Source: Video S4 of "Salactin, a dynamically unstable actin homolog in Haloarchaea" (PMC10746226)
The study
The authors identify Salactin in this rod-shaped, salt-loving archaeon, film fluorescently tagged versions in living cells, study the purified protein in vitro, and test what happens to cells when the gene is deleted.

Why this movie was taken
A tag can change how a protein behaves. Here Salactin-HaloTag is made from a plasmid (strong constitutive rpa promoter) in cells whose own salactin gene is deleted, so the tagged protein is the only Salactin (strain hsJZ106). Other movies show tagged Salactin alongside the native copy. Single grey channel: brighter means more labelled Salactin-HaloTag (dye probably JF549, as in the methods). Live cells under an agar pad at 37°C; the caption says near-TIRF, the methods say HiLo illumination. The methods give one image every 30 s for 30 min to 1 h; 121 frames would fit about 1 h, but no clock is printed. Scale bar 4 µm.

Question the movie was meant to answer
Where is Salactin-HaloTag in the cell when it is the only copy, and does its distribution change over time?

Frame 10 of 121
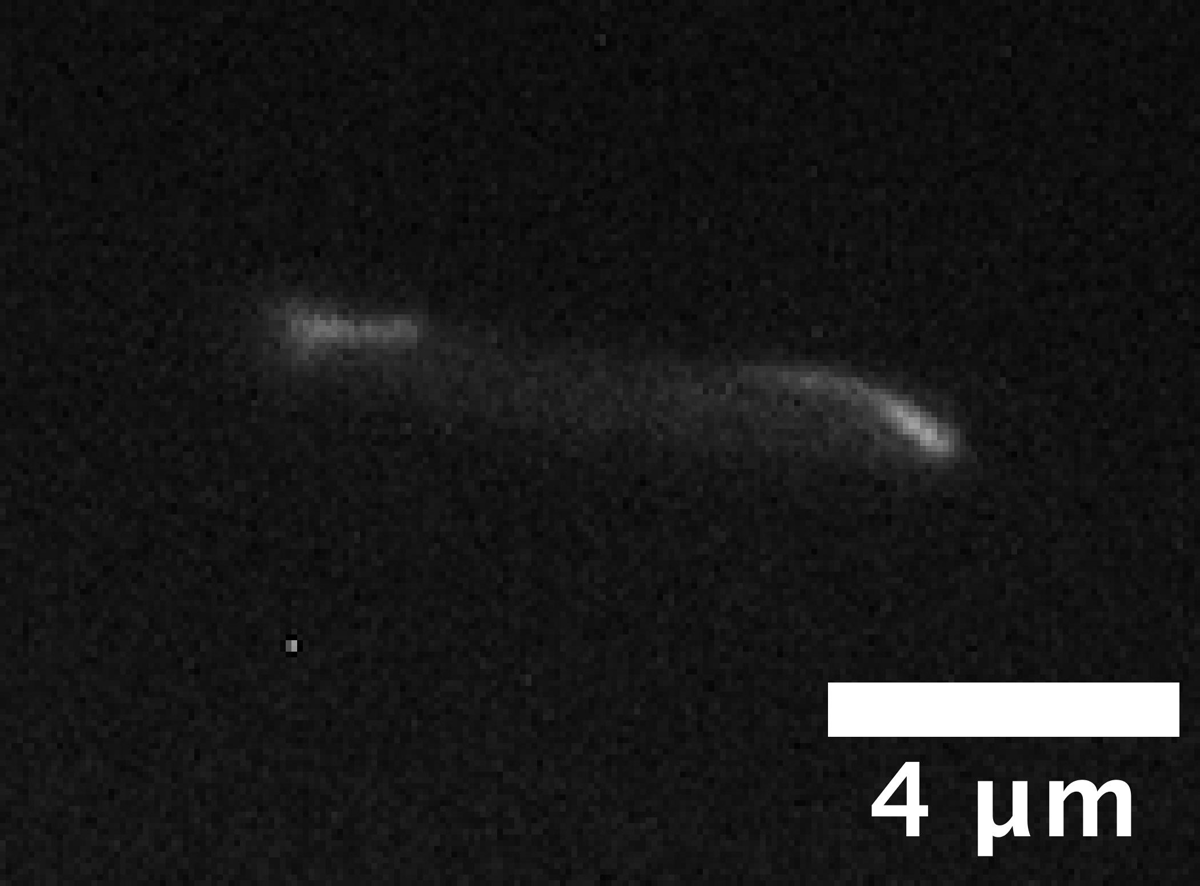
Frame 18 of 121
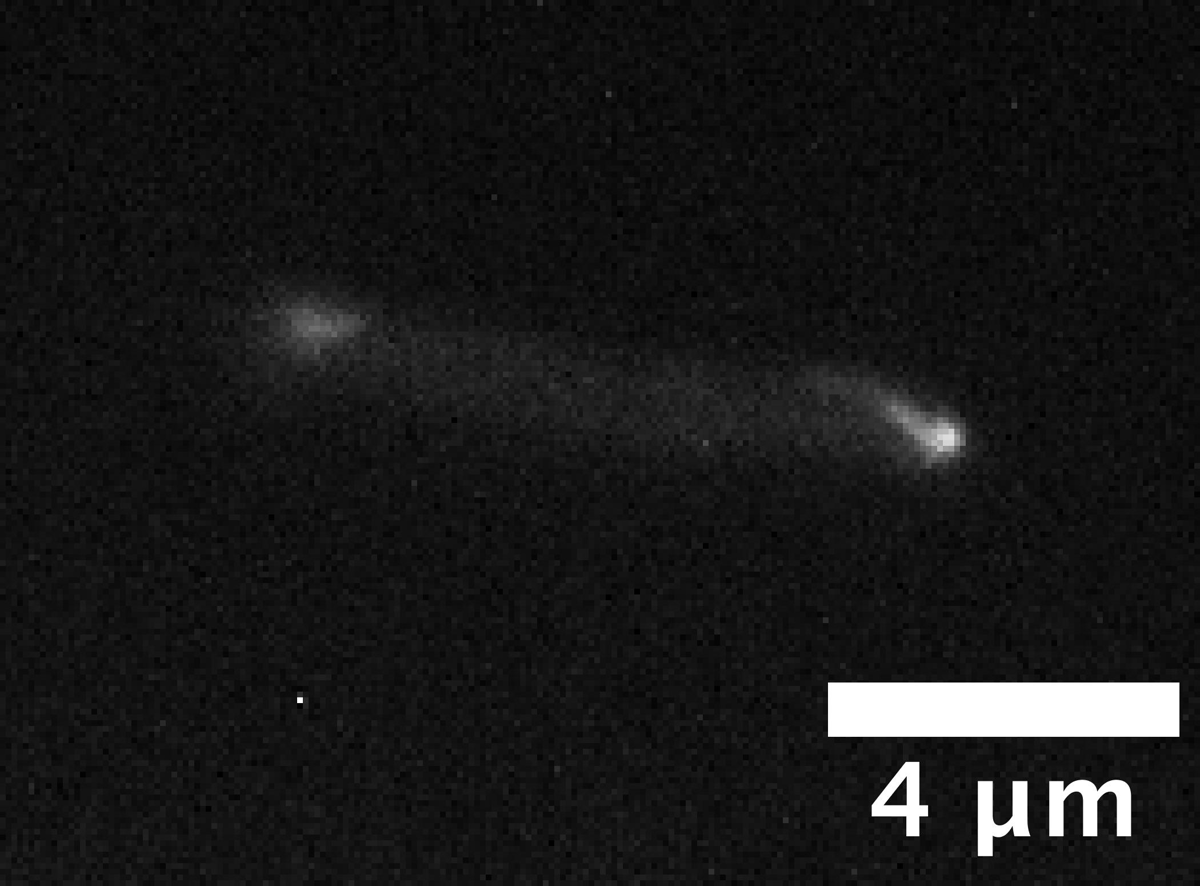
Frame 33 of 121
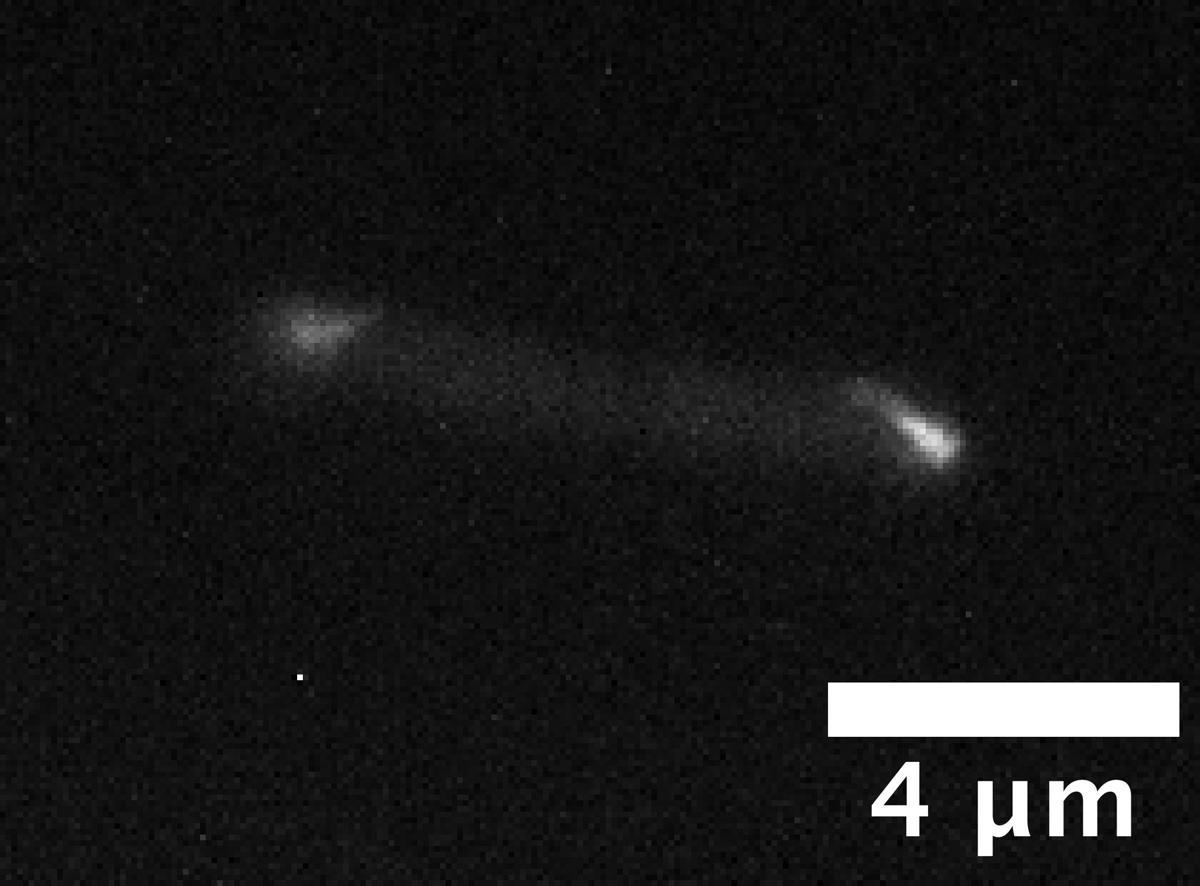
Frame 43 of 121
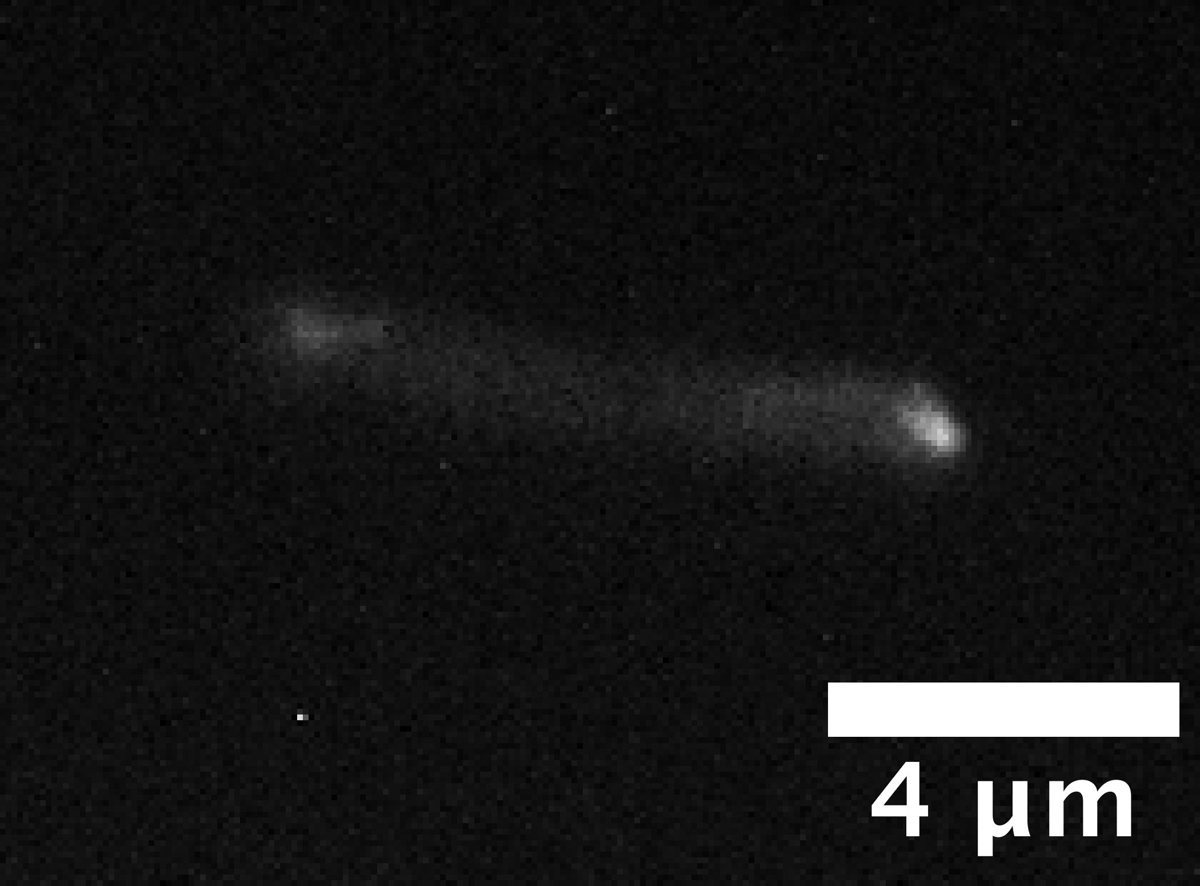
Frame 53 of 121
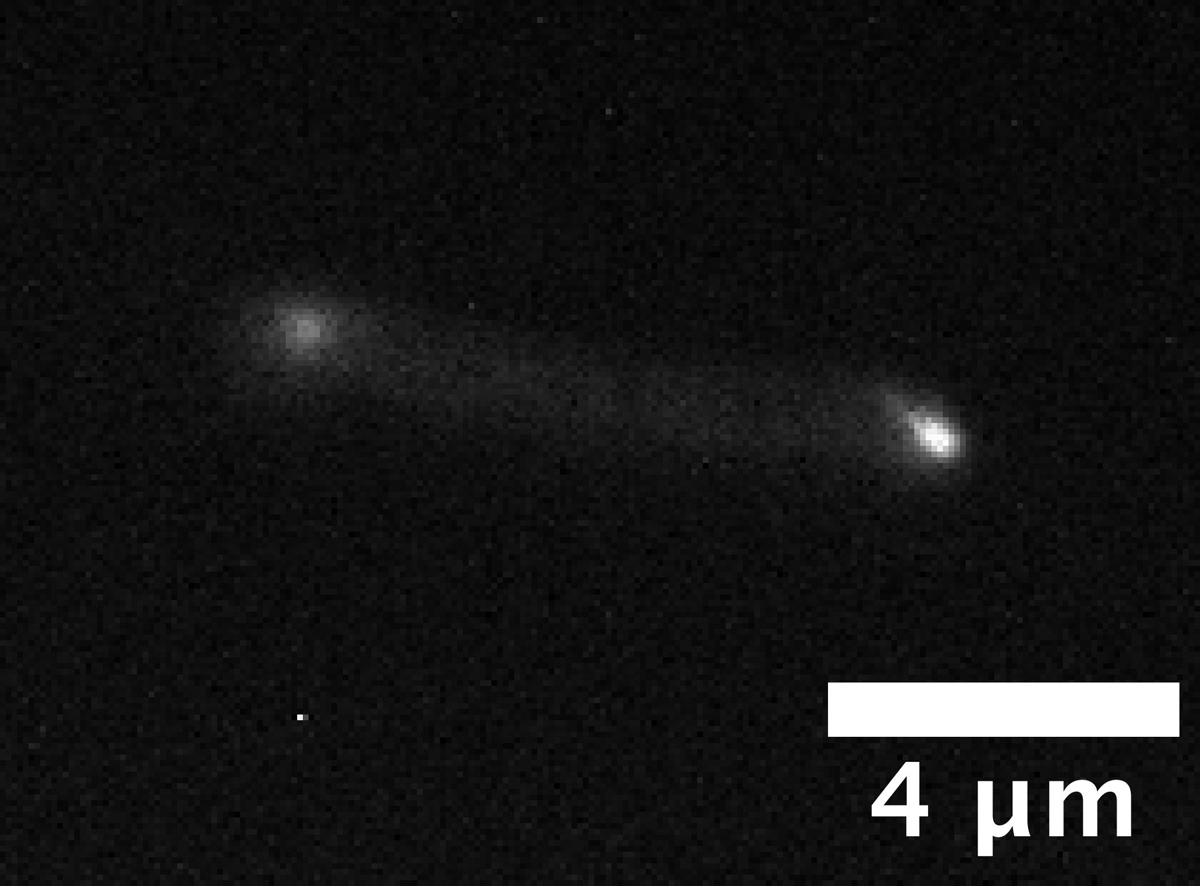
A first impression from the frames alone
Long filaments from both poles reach about 3.0–3.2 µm before loss, and free patches appear near one of these end points. Seen: the two long filaments of the brighter pole (near frames 14–15 and 45–46) and the one long filament of the opposite pole (frames 113–114) all reach 3.0–3.2 µm, about 1 µm short of midcell, before they are lost. The off-pole patch at frames 90–93 lies close to where both earlier filaments of the brighter pole ended. A much fainter patch seems to sit ahead of the growing tip in about the same place at frame 7. Inference: a fixed structure there (nucleoid edge, DNA cluster or membrane landmark) might capture Salactin or trigger collapse. A limited subunit supply or chance could also give similar lengths. Three long filaments in one cell are few, and the frame 7 patch is close to the noise.

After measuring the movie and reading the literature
Long Salactin filaments and brief off-pole patches
In one archaeal cell, 3 of about 15 counted actin-like filament losses happened at a length of roughly 3.1-3.6 micrometres, and short-lived loose patches appeared near where two of those filaments ended, but most filaments vanished at shorter lengths and nothing fixed at that place was seen.

The test that matters most cannot be run: nothing in any movie marks DNA, a chromosomal locus or the membrane, so no landmark can be seen. What follows concerns one cell.

Salactin filaments grow from the poles and collapse suddenly. The first reader saw three long filaments end at about the same length, with loose patches near two end points, and asked whether something fixed sits there.

Much of the description is right. Three filaments vanish in one frame step each, after frames 15, 46 and 114. The steadiest fit gives 3.2-3.3, 3.1 and 3.55 um; other trackers differ by several tenths. The patches are real: frames 6-8 and 88-96 near 5.7 um, plus a second patch near midcell in frames 87-91 that the reader missed. The bright-pole filaments ended at 5.8-5.9 um, at or beside those patches. I withdraw my earlier claim that one grew past the site.

The inference of a stopping point is not supported. Twelve other losses occur at 1.6-2.3 um, so the long ones are 3 of about 15. Growth does not pause consistently before loss: late against earlier rates are 3.6 vs 2.8, 2.1 vs 4.4 and 3.4 vs 2.9 nm/s, with overlapping intervals. The haze holds no lasting bright spot, only a dim notch or step at 5.0 um of unknown nature.

Some results lean the other way. No full loss falls between 2.3 and 3.0 um. Simulated chance makes the top three agree within 0.3 um in only 6.5% of cells, although any three long ones agree in 24%. Three of six patches start near the two filament ends, with p from 0.018 to 0.11 depending on a tolerance chosen afterwards. In S6 a filament was also lost at about 3.1 um, in a cell half as long, which fits a length limit better than a midcell landmark. S1 and S3 could not be measured reliably.

S6 shows a filament losing its pole-side part after frame 30 while its tip persists to 42. Free segments can therefore form, but the origin of the main movie's patches is untested.

The paper plots 181 catastrophe lengths, broad with mean 2.02 um, and Fig S4B appears to be this cell's kymograph, with patch and stripe visible but unmentioned. Off-pole assembly is known for a ParM relative.

Conclusion: chance collapse plus occasional off-pole Salactin is the likeliest reading. What is left as new is small: unremarked patches in one sole-copy cell and one S6 cell.

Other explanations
1) Fixed landmark (nucleoid edge, DNA cluster, membrane site) capturing Salactin or triggering collapse: about 13%. For: bright-pole ends at 5.8-5.9 and 3 of 6 patch episodes starting at 5.73-5.75; binomial p=0.018, 0.054, 0.112 for tolerances 0.2, 0.3, 0.4 um. Against: grouping and tolerance were chosen afterwards; the main patch drifts 0.4 um; others sit at 4.9, 4.5, 3.6; no lasting spot; no consistent pause; 12 losses well short of it. My earlier statement that filament 1 grew through the patch site is withdrawn: by the best fit it ended at that site.
2) Limited subunit supply: about 10%. For: similar absolute length from both poles and in S6; haze rises after losses (12.0 to 17.0 at 15-16; 14.0 to 18.0 at 46-47). Against: a rise follows any depolymerisation, and growth does not slow consistently. The third loss cannot be tested this way because that filament lay in the haze region.
3) Geometry or a forming division site near s=5.0: about 5%. For: steady dim notch or step; all 3 long filaments end on their own side. Against: tips end about 0.8-1 um from it, no clear narrowing; the S6 filament runs past its cell's middle.
4) Focus or illumination edge fixing the apparent tip: about 2%. Cannot be excluded for lengths, but one-frame loss of the whole filament is real disassembly.

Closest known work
Nearest opened: PMC10746226 (source; opened). Same: polar filaments, broad loss lengths, apparently this very cell in Fig S4B. Left over as new: only the measurement and mention of off-pole patches, and the weak coincidence of 3 of 6 with two filament ends. PMC4911067 (opened, passages): pSK41 ParM-YFP forms through the cytosol with no preferred place; same in off-pole assembly, differs in being a plasmid protein without dynamic instability. PMC5539076 (opened, passages): AlpC/AlpA, free adapter promotes and DNA-bound adapter prevents disassembly; same idea of DNA deciding filament fate, different protein, no Salactin evidence. PMC5059902 (MamK treadmilling) and PMC8187382 (Haloferax SepF/FtsZ midcell): search openings only, not opened.

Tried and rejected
Ridge-threshold tracker: jumped to 3.5-3.9 um from haze; not used. Fixed-band edge fit: clipped the dim-pole tip and gave a false late slow-down. Wide tracker: jumps by up to 0.9 um between frames. Step-edge fit along the lane is the steadiest and is preferred. Step detector also fires on haze changes at frames 86-88; those long bright-pole values were discarded. Automatic loss detection in S1 and S3 missed losses plain in the a check kymographs, so its empty result there counts for nothing. Persistent bright spot sought, not found. Septum reading of the notch unproven. Withdrawn: filament 1 passing through the patch site, and absence of a common length in other movies.

